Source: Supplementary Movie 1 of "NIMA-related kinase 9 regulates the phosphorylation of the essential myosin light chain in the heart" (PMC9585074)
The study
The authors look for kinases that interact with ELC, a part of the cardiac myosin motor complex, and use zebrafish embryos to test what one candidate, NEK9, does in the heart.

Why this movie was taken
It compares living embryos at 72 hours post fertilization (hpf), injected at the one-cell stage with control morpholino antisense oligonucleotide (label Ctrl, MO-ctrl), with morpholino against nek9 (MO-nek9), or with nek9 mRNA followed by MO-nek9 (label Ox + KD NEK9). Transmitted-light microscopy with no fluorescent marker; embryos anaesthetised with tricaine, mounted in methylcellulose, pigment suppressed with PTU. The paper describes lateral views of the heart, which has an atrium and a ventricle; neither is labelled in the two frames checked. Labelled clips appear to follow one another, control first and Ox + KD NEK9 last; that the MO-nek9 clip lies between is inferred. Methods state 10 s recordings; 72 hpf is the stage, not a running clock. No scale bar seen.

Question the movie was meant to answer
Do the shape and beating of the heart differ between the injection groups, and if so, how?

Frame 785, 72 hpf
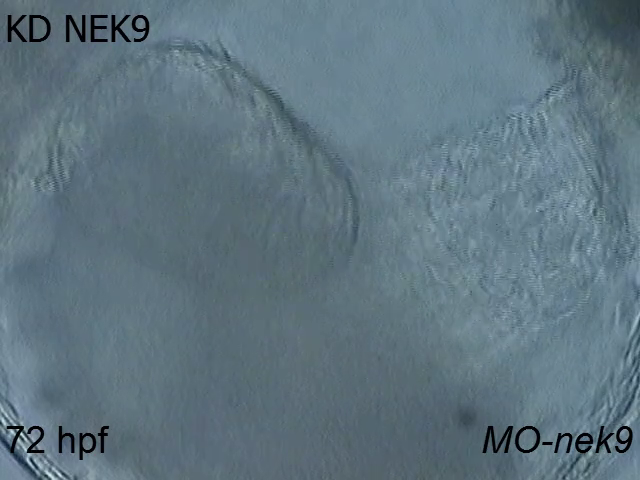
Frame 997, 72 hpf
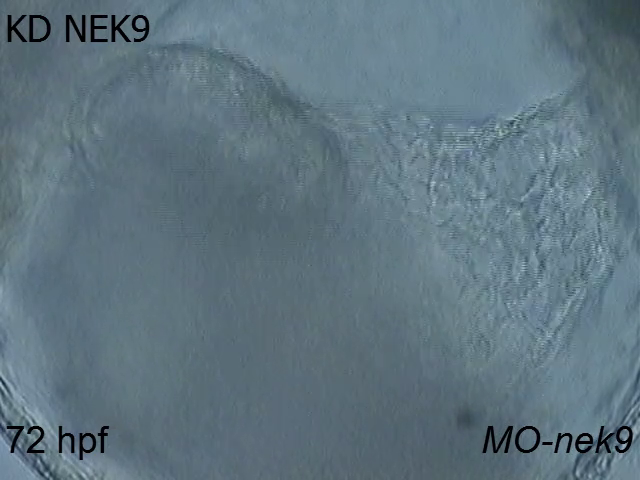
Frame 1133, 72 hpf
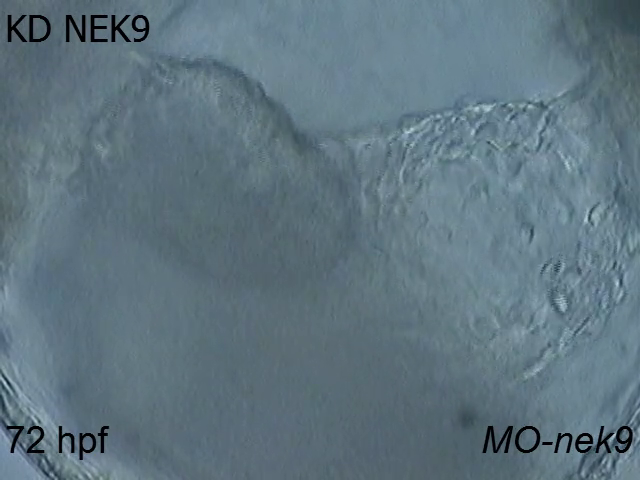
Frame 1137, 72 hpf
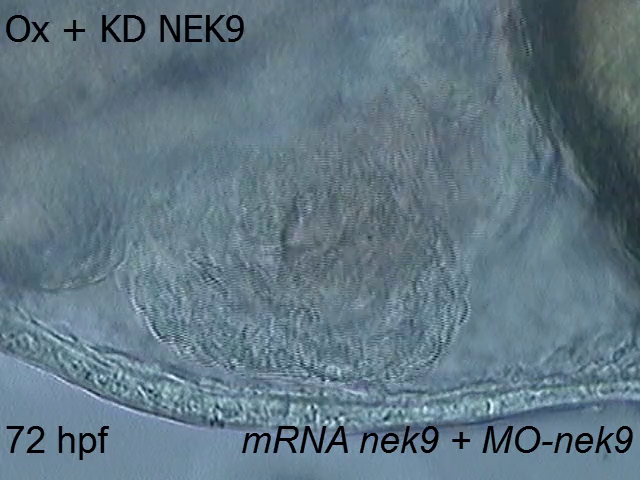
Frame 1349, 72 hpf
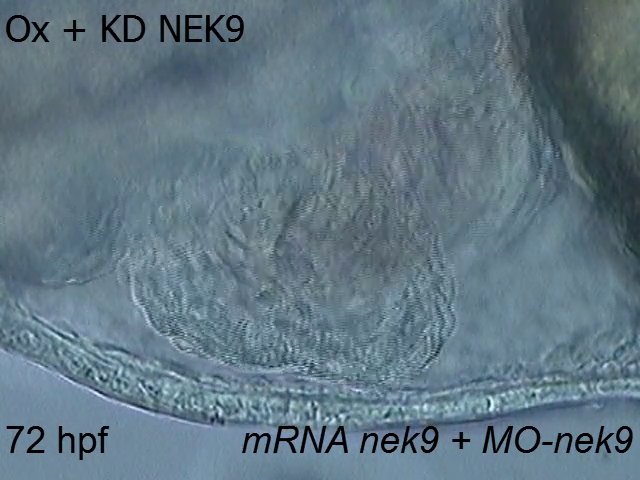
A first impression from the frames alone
Two-layered morphant atrial wall bridged by oblique struts. Seen: when the atrium is filled, a bright outer contour and a roughly parallel inner contour are separated by a clear band crossed by short slanting strands. The same lattice returns in frames 865, 913, 1009, 1105 and 1133. The notes mention only folds. Inference: the layers may be myocardium and endocardium separated by excess cardiac jelly with cell bridges, or may be cell borders on an obliquely viewed curved wall. Retained or swollen matrix could reduce the lumen and stop full emptying.

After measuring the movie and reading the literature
Double atrial wall outline, probably ordinary cardiac jelly
The filled atrium of one nek9-knockdown fish really shows two outlines with slanting strands between them, but a blood-free band of about the same pixel width also lines the atrium of the one mRNA-rescued fish, so it is probably the normal jelly layer and is not shown to be excessive.

An embryonic zebrafish heart is a muscle tube around an endocardial tube, with extracellular matrix (cardiac jelly) between them. The first reader saw two outlines joined by slanting strands in the nek9-morphant atrium and suggested swollen jelly, or a thin wall viewed obliquely.

What could not be tested comes first. The movie has no layer marker, optical section or scale, contracted frames are too blurred to follow the inner line, and each condition is one embryo. Layer identity and any effect on emptying are therefore untested.

What is seen: in 1 of 1 morphant, the same strands recur in frames 865 to 1132 and return each beat. In matched filled frames, outer and inner ridges lie 30-40 px apart on four profiles. There is no splice and focus is steady after frame 820. The inner line is patchy, with further lines between, which suits a single oblique wall.

Is a second layer plausible? In movie 3, 2 of 4 embryos, laz/laz and low-dose nek9 laz/+, show two clean atrial outlines, without struts, tighter than a shuffled null. Movie 2 was unreadable (0 of 4).

Is it excessive? My first numerical comparison was partly circular: shuffled data in the same search windows reproduced the rescue and control gaps, and I withdraw those numbers. A window-free test replaced it. Across 11 filled frames of the rescue embryo, blood flicker stops abruptly about 34-36 px inside the outer wall on 3 of 3 profiles, leaving a quiet band. So a blood-free band as wide in pixels as the morphant's exists in an embryo given nek9 mRNA. The control is ambiguous because the ventricle overlaps. The equality is between two embryos of different size and position.

The source paper says chambers were dilated and ventricular walls slightly thickened because jelly was poorly resorbed. Its figures, including Supplementary Fig. 4B, trace single chamber outlines and no atrial layers. Elsewhere, most cardiac matrix is atrial and still regionalised at 72-74 hpf, reduced contraction raises the atrial matrix index, and endocardial protrusions cross the jelly, fewer in the atrium.

Conclusion: a genuine double outline, most likely (about 60%) muscle and endocardium around ordinary jelly, with a single oblique wall the main rival (about 35%). A morphant-specific swollen, strutted wall that blocks emptying is unproven, and the rescue embryo speaks against excess.

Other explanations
(1) One thin curved wall seen obliquely, cell borders making the lattice: about 35%. For: patchy inner line, intermediate lines, similar texture along the lower right wall. Against: a true blood-free band of the same width in the rescue and clean double lines in 2 embryos of movie 3. Needed test: membrane reporters in optical section; cannot be run here. (2) Excess or swollen atrial jelly from nek9 loss (subset of the two-layer reading): about 15%. For: authors report poor jelly resorption, in ventricles; weak contraction raises atrial ECM index. Against: rescue band equal. (3) That such jelly limits emptying: untested, no evidence. (4) Interlace, compression or splice artefact: under 3%; the structure stays fixed to tissue over many beats. (5) Folds of a slack wall: under 5%; present when the chamber is full.

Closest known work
Nearest: PMC11266798 (opened): in zebrafish, atrial ECM volume normally falls 50-98 hpf, and reducing contraction with BDM raises the atrial ECM index. Same: matrix between layers in weakly beating atria. Differs: drug and ECM sensor, not nek9. Left as new: only the unproven nek9-morphant lattice. PMC11778784 (opened): most cardiac ECM is atrial, falls after 58 hpf, still regionalised at 72-74 hpf in healthy hearts - expects a visible band in normal atria. PMC8916774 (opened): endocardial protrusions cross jelly, fewer in atrium than ventricle at 48-72 hpf; closest to the struts. PMC8752364 (opened): thicker ECM in the future atrium at 26 hpf, Hapln1a-dependent; earlier stage. PMC6739419 (opened): jelly separates endocardium and myocardium in enlarged atria, 52 hpf. PMC6463132 (abstract only): jelly review. PMC9585074 (source): ventricular jelly only.

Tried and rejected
My first gap comparison was partly circular: shuffled profiles in the same windows gave 42 px for the rescue (observed 43; P=0.22 for tightness) and 52 px for the control (observed 49; P=0.56), so those two numbers are withdrawn. The rescue was re-measured without windows by blood variation. The control stayed ambiguous: a partial dim strip inside the outer wall on some of 3 profiles, with ventricle overlapping. Morphant blood-motion map: inconclusive. LD NEK9 gap through contraction: tracking hit window limits. Rescue outer-line contrast was 0.6 of a reference strip that contains other tissue. Micrometres from Fig. 4A not used: panel cropped.

